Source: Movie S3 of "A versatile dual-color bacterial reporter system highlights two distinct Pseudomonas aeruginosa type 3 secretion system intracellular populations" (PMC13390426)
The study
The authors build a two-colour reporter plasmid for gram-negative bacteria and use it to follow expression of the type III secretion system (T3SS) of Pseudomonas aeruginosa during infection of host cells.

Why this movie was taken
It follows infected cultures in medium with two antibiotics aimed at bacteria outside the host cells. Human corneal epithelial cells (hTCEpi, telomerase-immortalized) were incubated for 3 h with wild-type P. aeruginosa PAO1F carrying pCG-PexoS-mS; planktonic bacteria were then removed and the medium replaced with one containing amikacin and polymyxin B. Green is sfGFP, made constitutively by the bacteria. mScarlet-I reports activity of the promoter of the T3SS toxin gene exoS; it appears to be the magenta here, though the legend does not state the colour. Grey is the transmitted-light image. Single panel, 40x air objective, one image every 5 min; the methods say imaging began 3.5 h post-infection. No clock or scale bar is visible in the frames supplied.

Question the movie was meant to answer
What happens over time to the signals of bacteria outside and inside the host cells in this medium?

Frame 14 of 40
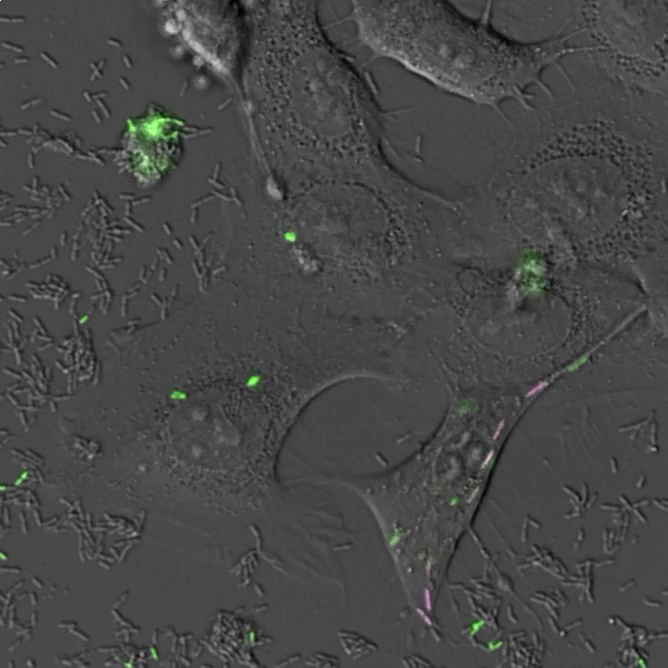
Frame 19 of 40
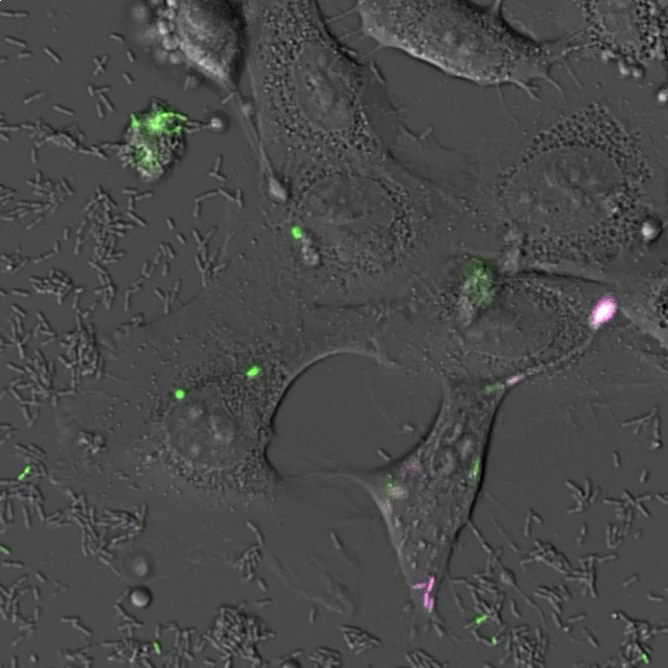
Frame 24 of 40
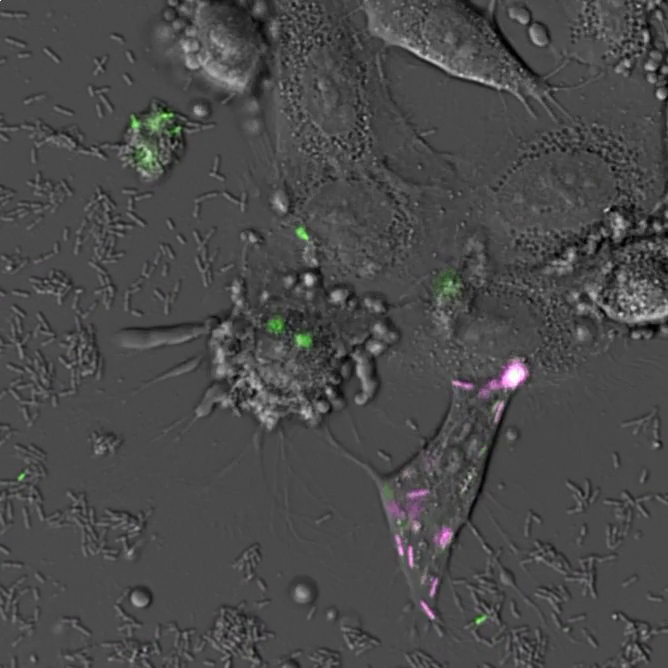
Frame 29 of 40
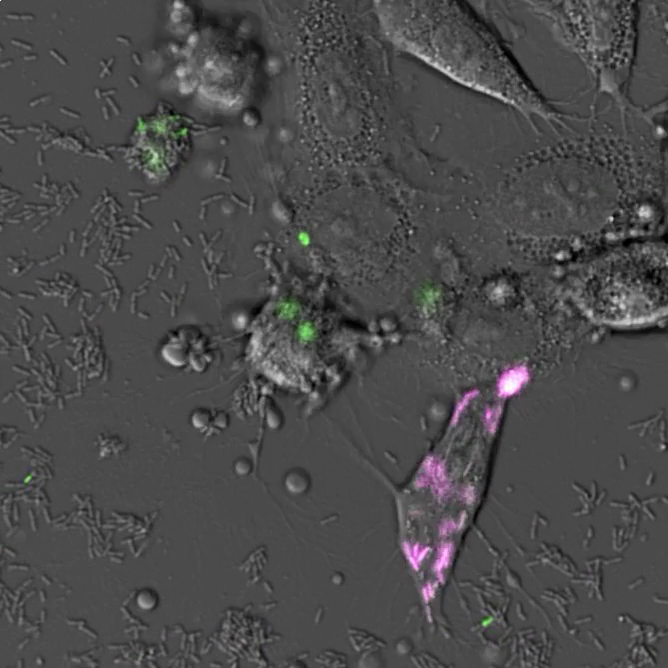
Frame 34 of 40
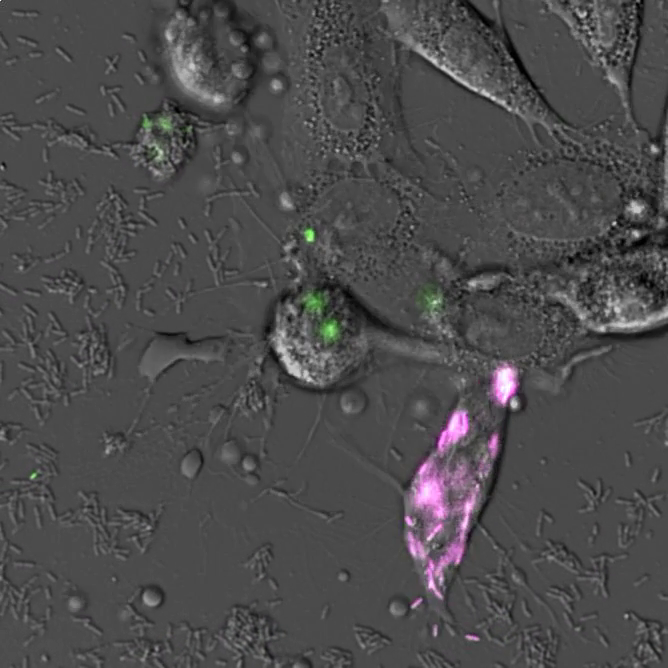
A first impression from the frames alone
An exoS-on rod sits in the extension joining two hosts as the neighbour begins to collapse. Frames: an mScarlet-I rod lies in the left extension of the tapered cell at 21, slightly farther out at 22, and a labelled rod is back at the cell corner at 23. The neighbour is still spread at 21, is pulling in at 22, and is blebbing and rounding at 23-24; a tether still joins the two cells afterwards. The border cell, which also contracts in this period, lay near the bulb end of the other process at 17-19. Inference: bacteria in host extensions might reach, signal to or inject a neighbour across a junction. The order also fits coincidence or mechanical pulling. The cell lying against the bulb from 21 to 40 stays spread, which argues against simple contact toxicity.

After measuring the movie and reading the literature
Bacterium in cell bridge, neighbour's collapse not linked
A toxin-gene-active bacterium enters a thin bridge between two infected cells one or two frames before one of them collapses, but this is one event, the bacterium stays short of that cell's body, and cells without such a bridge also collapse, so no link is shown.

What cannot be tested comes first: the movie has no death dye, no toxin-injection reporter and no cut tether, and the key sequence happens once. It can show order and distance, not cause.

The sequence is real, with one correction. A single exoS-on rod enters the tapered cell's left extension at frame 20, not 21, and moves outward 14 and then 19 pixels in the next two 5-minute steps. The window held no magenta in the ten frames before, and drift was small. Fig 7C, which matches frame 21, shows the same rod. The neighbour is quiet until 21, then moves abruptly, blebs by 22 and is round by 24. At onset the rod's tip was still about 45-58 pixels from the neighbour's body. Fine overlapping membrane in the tether cannot be resolved.

Counting cells weakens the link without abolishing it. In this movie 2 of 3 cells adjoining a loaded process collapsed, against 2 of 6 others (p=0.40). Movie S2 adds a cell that bacteria press on for about 3 h while it stays spread, giving 2 of 4 against 2 of 6 (p=0.55). These counts have almost no power. Two observations count against my reading: both process-end cells collapsed, and the border cell's contraction, already under way, about doubled as rods reached it.

I favour coincidence, about 75%. Rod traffic into processes is ordinary: the other process was entered from frame 13, and pili-driven motion of cytosolic P. aeruginosa is known. The neighbour holds its own T3SS-off bacteria, which in this cell line are reported to be able to kill their host, with transient blebbing seen in dying invaded cells. This is only a candidate cause: two other cells with T3SS-off bacteria stayed spread, and two cells blebbed with no labelled bacteria in view. Injection through the tether, pulling by the tapered cell and a shared death signal remain minor rivals.

The nearest opened paper, PMC9765609, already describes moving cytosolic and killing vacuolar populations. What is left is the timing of one rod in one tether, too little for a new claim. Comparing many tethered and untethered neighbours with matched infections of their own would settle it.

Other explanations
1. Injection or contact toxicity through the tether, about 8%. For: order of events; persistent tether; 2 of 2 process-end cells collapsed; border-cell flow doubled as rods arrived. Against: gap 45-58 px at onset, lag 5-10 min, 2 of 4 adjoining cells stayed spread, the S2 one for about 3 h. Overlapping fine membrane in the tether cannot be resolved, so not excluded. 
2. Mechanical pulling, about 7%. For: the bulb end lets go of its far attachment at 19-20 and the border cell was already moving before rods arrived. Against: the neighbour contracts up and right into its own lamella, and the tether follows it (+5 px/frame at 22->24). 
3. Shared or soluble death signal, about 10%. For: three of four collapses fall in frames 16-24 and two of the cells show no labelled bacteria. Against: conditioned medium from infected cells did not raise death rates in PMC10597407. 
4. The neighbour's pull draws the rod outward. Rod entry at 20-21 precedes gross movement, so it does not explain entry; it may add to the 21->22 step. 
5. Artefact: rejected for the rod (three consecutive frames, zero signal in the ten before, low drift; also in Fig 7C).

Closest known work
Nearest opened: PMC9765609 (passages): cytosolic T3SS-on bacteria disseminate by twitching; vacuolar bacteria without cytosolic cell-mates trigger host death. Same on/off contrast between the loaded cell and its neighbour; passages read describe no tether. Left as new: only the timing of one rod in one tether. 
PMC10597407 (opened, passages): hTCEpi death from T3SS-null bacteria, transient blebbing in dying invaded cells, caspase-4; some bystander cells also die. Differs: mutants, propidium iodide. 
PMC6703432 (opened, passages): pili-driven motion of cytosolic PAO1 in corneal cells; microtubule disruption also in adjacent cells, so an effect on neighbours has precedent, but not death. 
PMC8853526 (opened, passages): ExoS delays lytic death of the invaded cell. 
PMC12339937 (opened, passages): extracellular T3SS-on bacteria act on bacteria inside a host via Ca2+ influx; not through a tether. 
PMC3776860 (opened, passages): bleb niches; no match. 
PMC9769577 (abstract only): Chlamydia moves through nanotubes; transfer not seen here. 
PMC12421969 (abstract only): Shigella protrusions into adjacent cells with T3SS translocation; differs, no rod reaches the neighbour's body here.

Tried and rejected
Collapse before rod entry: rejected, only slow margin drift from about frame 15 and no flow jump until 21->22. Drift and repeated frames: no near-duplicate frames in main movie. Association of collapse with adjoining a loaded process: not detected, p=0.40 and 0.55, with almost no power. Border cell, new window at the far right edge: moving before rods arrived, faster as they arrived; this goes partly against my reading. Its biggest flow values at 22->24 come with blebbing and are rough. DIC texture as a collapse clock rejected, cells leave the windows; in S2 the lower-cell texture rises late, 17.6 to 24.5, so a later change after the movie's end is possible. S2 playback has 73 distinct images in 182 frames. One flow run gave no output and was redone smaller. P. aeruginosa nanotube or spread searches gave no direct match.

